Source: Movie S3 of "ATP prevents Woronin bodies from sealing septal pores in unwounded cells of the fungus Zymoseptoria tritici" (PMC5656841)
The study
Z. tritici, a wheat pathogen, grows as chains of cells separated by septa, each with a small central pore. Woronin bodies are organelles that sit near these pores and are known in related fungi to plug them after injury. The authors rupture single cells with a laser and use live imaging and electron microscopy to study how this works.

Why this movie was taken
It is part of the basic description of wounding. The cells express eGFP-Sso1, a plasma membrane marker, in the wild-type IPO323 background; no drug is mentioned. Woronin bodies are not labelled. Fluorescence is shown in greyscale. There are three panels side by side, apparently three separate examples, each with a septum (bright horizontal line) between an upper cell labelled "Intact cell" and a lower cell labelled "Injured cell". Rupture was by a 200-ms pulse of a 405-nm laser; its exact time relative to the first frame is not stated. The printed clock (seconds.milliseconds) runs from 00.000 to 12.616, about 0.15 s per frame. Scale bar 2 µm.

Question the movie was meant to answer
What happens to the septum, and to the cells on either side of it, when one of the two cells is ruptured?

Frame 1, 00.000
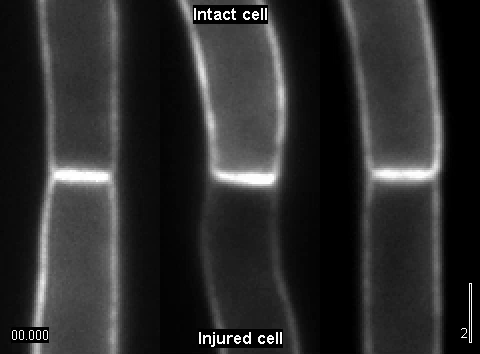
Two neighbouring *Z. tritici* cells share a septum, a cross-wall lined on each face by plasma membrane and pierced by a small central pore. In filamentous fungi such pores generally let cytoplasm pass between cells, while turgor presses each plasma membrane against its wall. When both cells hold similar turgor, the septum carries little net load. Rupturing one cell should remove its share, leaving the cross-wall loaded from one side and the intact cell at risk of losing cytoplasm through the pore. The experiment tests how the septum and survivor cope.

eGFP-Sso1, a plasma membrane syntaxin, outlines the cells. The septum is brightest, probably because two closely apposed membranes are seen edge-on, perhaps with some Sso1 enrichment. The pore is not resolved, and with Woronin bodies unlabelled, plugging cannot be seen directly.

At this moment all three septa are nearly straight, so pressure across them is probably close to balanced, and the lateral membranes of the lower cells are continuous with no visible breach. The lower cell is much dimmer than its neighbour in the middle example but not in the left one, so brightness alone does not show injury; expression, focus or earlier bleaching could differ. The cells look pre-rupture, though the pulse time is unstated.

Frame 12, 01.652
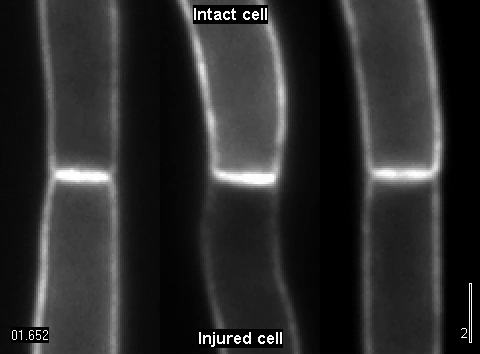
The cells hold steady through these 1.65 s. All three septa keep their nearly straight profile, and the side membranes of both neighbours stay continuous and in place, so there is no sign that either cell has lost turgor. A turgid walled cell that is breached should lose pressure quickly, and an unbalanced septum would be expected to bow toward the ruptured side if it is flexible enough. The stable shapes therefore fit pressure still being balanced across the cross-wall, and serve as a baseline for each pair.

The lower cell of the left pair dims by roughly a tenth, mostly around 1 s, and its neighbour dims slightly too, without any shape change or retreat of membrane from the wall. A small focus or illumination change fits this better than escaping cytoplasm; the middle and right pairs do not fade, so eGFP-Sso1 bleaching is not evident. The lower cell of the middle pair, dim from the start, also keeps its outline, which supports the earlier view that its low signal does not by itself mean injury.

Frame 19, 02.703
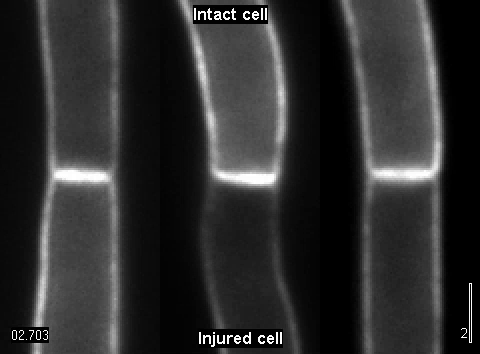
Neither the septa nor the cells beside them visibly respond over this second. All three cross-walls keep their nearly straight profile, and the eGFP-Sso1-labelled membranes of both neighbours stay continuous, with no loss of cell width and no retreat from the wall, so nothing shows that a lower cell has been breached yet. In the right pair both cells brighten together by about a tenth at roughly 2.5 s. Cytoplasm moving through the pore would not raise both sides at once, so a shared change in focus or illumination is more likely.

The steadiness lengthens the baseline: over about 2.7 s the septa show no drift of their own, so a later abrupt bend could be attributed to wounding. Balanced turgor remains the likeliest reason they stay straight, but shape alone cannot prove it, because a stiff septum could also hide a modest pressure difference.

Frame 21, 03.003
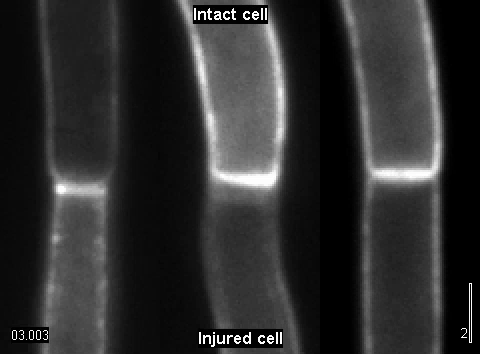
The lower cell of the left pair has now ruptured and lost turgor. The loss falls within the single exposure at 02.853, when the glow of the laser pulse fills the field and septum and walls appear at both their old and new positions. By 03.003 the distance between its side membranes has shrunk by about a third, as expected when an elastic wall stretched by pressure recoils. Its eGFP-Sso1 outline turns from smooth to beaded, probably because the membrane buckles or gathers into clusters as its wall shrinks.

The septum moves about 0.5 µm toward the injured cell, and the intact cell's end rounds at its corners. The survivor's turgor probably now pushes against an unsupported cross-wall, while shortening of the collapsed cell may also pull it. The injured-side face remains fairly straight, so this is displacement more than bowing. The survivor keeps its width, so it has not visibly collapsed. Its outline and interior dim together by about 40%; bleaching by the pulse or a focus shift fits better than leakage, since cytoplasm bleeding through the pore should not thin a membrane marker along the wall.

In the middle pair, a haze appears just below the septum and the lower cell brightens and its walls blur inward, probably because rupture began and the septum started moving during this exposure. The right pair is unchanged.

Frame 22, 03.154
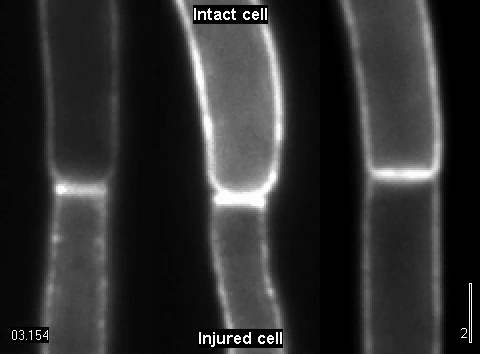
The lower cell of the middle pair has now lost turgor, and most of the deflation falls within about one 0.15 s frame. It narrows by roughly 30%, its wall probably recoiling elastically, and its eGFP-Sso1 outline turns patchy, as in the left pair.

The septum moves about 0.7 µm toward the injured cell and narrows with it, so its rim seems to follow the shrinking wall. The intact cell, still full width farther back, rounds its end into a dome, as expected if its turgor now meets a cross-wall with no opposing pressure. The injured-side face stays nearly flat, suggesting a septum stiff enough to shift more than bow. The thicker bright band could be membrane gathered at the narrowed junction, or tilt.

Both cells of this pair are brighter than before rupture, the survivor by about a quarter, so a laser-evoked rise or a focus change contributes as well as membrane crowding.

The left pair holds its new shape, so its collapse was brief. The survivors show no obvious deflation, though pore sealing remains untested. The right pair is unchanged.

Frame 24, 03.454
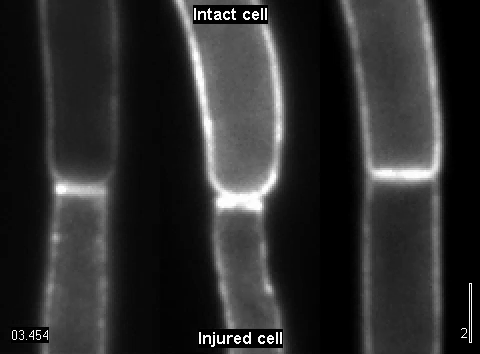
The injured cell of the middle pair is still relaxing, but far more slowly. After the abrupt collapse, its junction with the septum narrows by roughly another tenth and the septum creeps about 0.1 µm further toward it over 0.3 s. This tail probably reflects the last pressure draining and the wall settling viscoelastically.

The intact cell holds its width, and its rounded end presses a little deeper onto the septum, as expected if it still has turgor. It dims, but from the raised level that came with rupture and not below its starting level, so this looks like a laser-evoked signal fading, not lost contents. The eGFP-Sso1 band is now brighter at both sides than along its central injured-side edge, perhaps because membrane folds at the squeezed rim; this does not show the pore or a plug.

The left pair keeps its shifted septum and narrowed injured cell without rebounding, and its survivor is not visibly deflating. The right pair remains unruptured.

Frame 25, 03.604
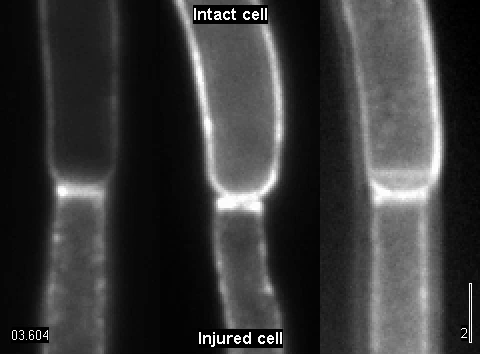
The lower cell of the right pair has now ruptured and lost turgor, completing the same response in all three examples. Within one 0.15 s frame it narrows by roughly a third, as its wall probably recoils elastically, and the septum moves about 0.7 µm toward it. The intact cell keeps its width farther back while its end rounds into a dome. That fits its turgor pushing against a cross-wall that has lost its opposing pressure, with shortening of the injured cell possibly adding a pull. The injured-side face again stays nearly flat.

A faint eGFP-Sso1 band remains at the septum's old position, most likely because one exposure caught it before and after a very fast jump, rather than a second membrane. Signal also rises outside the cells, probably from the laser pulse, so the brighter injured cell does not show cytoplasm entering.

In the left pair the injured cell contracts again by several percent in this one frame and the septum's injured-side face shifts by about 0.05 µm, a small second step that may mean residual pressure escapes in bursts or the wall settles in jumps. The middle pair largely holds, and neither survivor shows obvious deflation.

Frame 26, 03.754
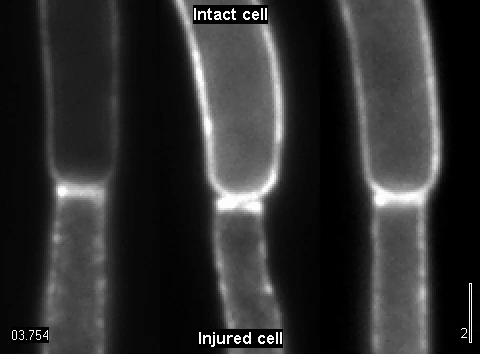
The right pair is settling after its collapse. The septum creeps only about 0.1 µm further toward the injured cell and that cell narrows by just a few percent, so most of its turgor was gone by the previous frame. As in the middle pair, the slow remainder probably reflects residual pressure draining and the wall relaxing. The faint band at the septum's old position has vanished, which supports a fast jump during one exposure rather than a second membrane.

The intact cell keeps its width and a smooth eGFP-Sso1 outline around its domed end, as expected if it remains turgid. The injured cell's membrane is beaded along one side, probably from slack membrane buckling or clustering along the recoiled wall, while the other side is still fairly smooth. Both cells dim together with the surrounding medium, consistent with the laser pulse ending rather than cytoplasm being lost.

The left and middle pairs are essentially unchanged. Their survivors show no progressive deflation, but this cannot show whether the pores are plugged.

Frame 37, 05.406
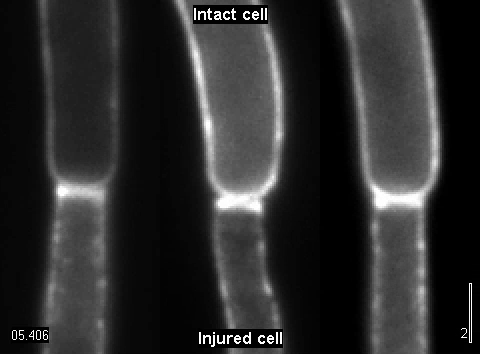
The three injured cells have passed from fast collapse into a new, stable state. Over 1.65 s none of them regains width and the septa stay displaced, so no turgor visibly returns. The right pair changes most: its injured cell and septal rim narrow by only a few percent at most, while its eGFP-Sso1 outline breaks into distinct beads on both sides, mostly within the first second. In this cell beading therefore lags behind wall recoil, as if slack membrane gradually gathers into folds or clusters. Several beads in the middle cell stay in place, perhaps because the membrane remains held near the wall.

The intact cells keep their width and rounded ends about 2 s after their neighbours ruptured, so they probably retain most of their turgor. That fits a sealed pore, but also slow leakage through a tiny open one. The middle injured cell dims by about a tenth and its survivor slightly, which could be fading of the laser-evoked signal, focus or bleaching, with some loss of contents from the injured cell possible. The right pair, once the pulse glow has gone, does not dim.

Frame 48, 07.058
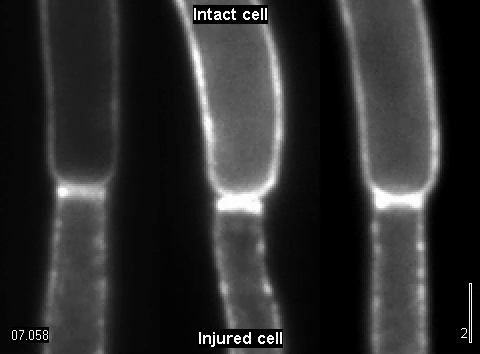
The wounded pairs are now mechanically at rest. No septum visibly moves over this 1.65 s, no injured cell regains width, and the survivors keep their full width and rounded ends about 3.5-4 s after rupture. If their pores were open wide enough to drain turgor quickly, the survivors should be narrowing and the septa relaxing back, so rapid pressure loss looks unlikely. Sealing by a Woronin body would explain this, but so would a pore too small to leak noticeably in seconds, or water uptake balancing a slow leak.

The injured cells' membranes still change slightly. In the middle cell, streaks of eGFP-Sso1 tighten into compact spots at fixed positions, and the right cell's existing beads stand out a little more, probably because slack membrane continues to gather locally without sliding along the wall. The left injured cell holds its brightness within frame-to-frame variation. Both middle cells brighten together by about a tenth, so the fuller look of their septum is probably focus or illumination and does not show plugging.

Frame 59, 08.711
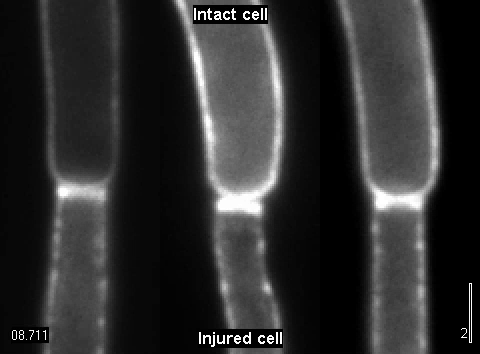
The three pairs stay mechanically stable more than 5 s after rupture. The survivors keep their width and rounded ends, the septa hold their displaced positions, and no injured cell reinflates. This extends the evidence against rapid turgor loss through the pore, but still cannot separate a plug from a leak too slow to see or balanced by water uptake.

The slow change is in the left injured cell, where eGFP-Sso1 along one side resolves from hazy patches into a clearer row of spots; the other side was already spotted and changes little. Slack membrane is probably still gathering into folds or clusters at sites held near the wall, although a small focus change could also sharpen them. The right cell's spots stay in place while both cells of that pair dip slightly in brightness together, which points to focus or illumination more than to loss from the injured cell.

The right septum looks a little thinner at its centre than at its rim, but mild dimming of a near-saturated band could produce this, so it does not show plugging or further bending.

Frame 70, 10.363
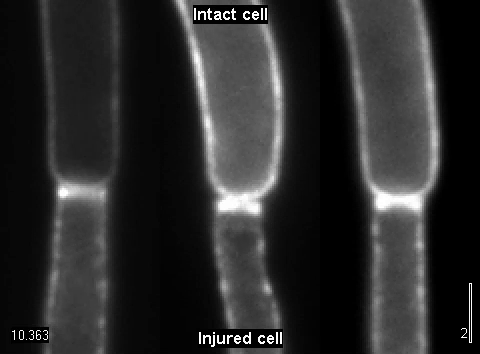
The survivors continue to hold their shape about 7 s after their neighbours ruptured, with full width, rounded ends and smooth eGFP-Sso1 outlines, while the displaced septa and narrowed injured cells stay put. Another 1.65 s without measurable deflation further tightens the limit on any net volume loss through the pores, but it still does not identify a plug.

Signal falls by several percent in both cells of the left and middle pairs, but not in the right pair. The middle survivor dims together with its injured neighbour and its outline does not shrink, so focus, illumination or bleaching explains it better than escaping cytoplasm. The lower brightness probably explains why the middle septum's near-saturated band now shows bright corners on the injured side and a bright centre toward the intact cell. This pattern fits a domed survivor end resting on a cross-wall with membrane gathered at its squeezed rim, but the pore remains unresolved. The left septum likewise keeps one brighter spot at its rim, perhaps a local membrane fold. Spots along the injured cells stay fixed, so their slack membrane has largely finished rearranging.

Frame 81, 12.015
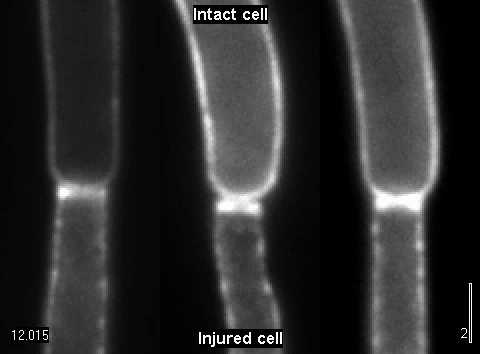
The three pairs remain in the state they reached soon after wounding, now about 8.5-9 s after rupture. The survivors keep their full width, rounded ends and smooth eGFP-Sso1 outlines, the septa stay displaced, and the injured cells neither reinflate nor shrink measurably further. The collapse took a fraction of a second, so this long plateau suggests that each cross-wall now separates a turgid cell from a depressurised one. A plugged pore would explain it, as would a slow leak offset by water uptake, and this label cannot tell them apart.

The middle pair is nearly unchanged in brightness and the right pair is slightly brighter, so neither shows a steady loss of signal. In the right pair the septal centre again looks thinner than the rim, and the injured-side edge does not bulge. This argues against marked bowing into the injured cell. Membrane gathered at the squeezed rim probably makes it look thicker there, though saturation of so bright a band could also shape this pattern, and the depth of the central notch varies between frames.

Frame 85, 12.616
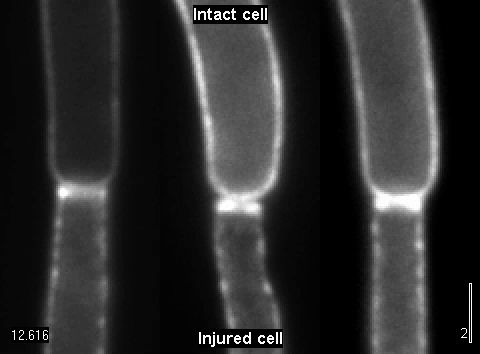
The three pairs do not visibly change over this last 0.6 s, ending about 9-9.8 s after rupture with the septa still displaced, the injured cells narrow and beaded, and the survivors at full width with rounded ends and smooth eGFP-Sso1 outlines. Small brightness differences in the middle and right cells are flicker. The notch on the injured side of the right septum varies between frames; the lack of obvious bulging is the firmer evidence against strong bowing.

The movie therefore shows that losing one cell's turgor shifts the cross-wall toward the injured cell within a fraction of a second, while the neighbour keeps its shape. The survivor's pressure probably holds the septum there, helped by the recoiled wall at its rim. In other laser-wounding work on this fungus, a Woronin body plugs the pore, usually from the intact side [PMC5745230]. The stability here fits that, but showing it in these cells needs the organelle labelled, the pore resolved, or a mutant without it.

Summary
Neighbouring *Z. tritici* cells press on their shared septum from both sides, and balanced turgor probably kept all three septa nearly straight at first. The lower cells then ruptured, each within about one exposure: left at 02.853, middle between 03.003 and 03.154, right at 03.604. Their side membranes closed in by roughly a third, mostly within one to two frames, as expected if a wall stretched by turgor recoils when pressure is lost. The septum moved about 0.5 µm (left) to 0.8 µm (middle and right) toward the injured cell and its rim narrowed, while the survivor's end rounded into a dome. The survivor's turgor probably pushes against the now unsupported cross-wall, with shortening of the injured cell possibly adding a pull. After brief further creep, and a small second contraction of the left injured cell at 03.604, the septa stayed displaced to 12.616. Survivors kept their width and smooth eGFP-Sso1 outlines, while the injured cells stayed narrow and their membranes became beaded. For about 9 s the septum therefore probably separated a turgid cell from a depressurised one.

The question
The movie clearly answers the mechanical question. In all three pairs, rupture makes the injured cell shrink and shifts the septum toward it, with the intact cell's end bulging the same way and its width preserved. Compare 00.000 with 02.853-03.003 (left), 03.154 (middle) and 03.604-03.754 (right); 08.711 and 12.616 show that the state persists. The authors' review describes this kind of response as the septum bending toward the injured cell under a pressure gradient [PMC5745230]. Here the survivor's domed face is clear, but the injured-side face stays nearly flat, so bending of the septal wall itself is uncertain. How the survivor keeps its shape is not answered by this label: plugging, slow leakage or compensating water uptake all fit. Other work favours plugging: in this fungus the pore is about 41 nm wide and the Woronin body about 129 nm, and Woronin bodies close the pore from the intact side in about 85% of cases [PMC5745230].

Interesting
1. Slack membrane forms beads of eGFP-Sso1 at nearly fixed sites. They appear during the collapse in the left cell but sharpen over about a second or more in the others. They could be folds pinned at wall attachments, or Sso1 clusters. The beading is certain, its cause is not. Electron microscopy, a lipid dye and an eisosome marker would help distinguish these.

2. In all three pairs the injured cell's interior brightens about twofold relative to its survivor, even once the pulse glow has gone. In the left pair this shows as the survivor dimming while the injured cell does not. Out-of-focus membrane crowded into a smaller cell is the likeliest cause. In a companion movie of the same study, mCherry-Sso1 shows a similar relative rise in the injured cell while the diffuse ZtHex1-eGFP signal drains from it almost completely, so inflow of cytoplasm is unlikely. Imaging a membrane and a cytosolic marker together, with unlabelled cells as a control for laser-induced fluorescence, would settle it.

3. The septum narrows with the collapsing wall and its band looks thicker, especially at the rim. The cross-wall may be compliant, with membrane gathering at its edge. Narrowing is clear, but tilt or saturation could mimic thickening. Three-dimensional imaging with separate wall and membrane labels, comparing rupture with osmotic shrinkage, would test this.

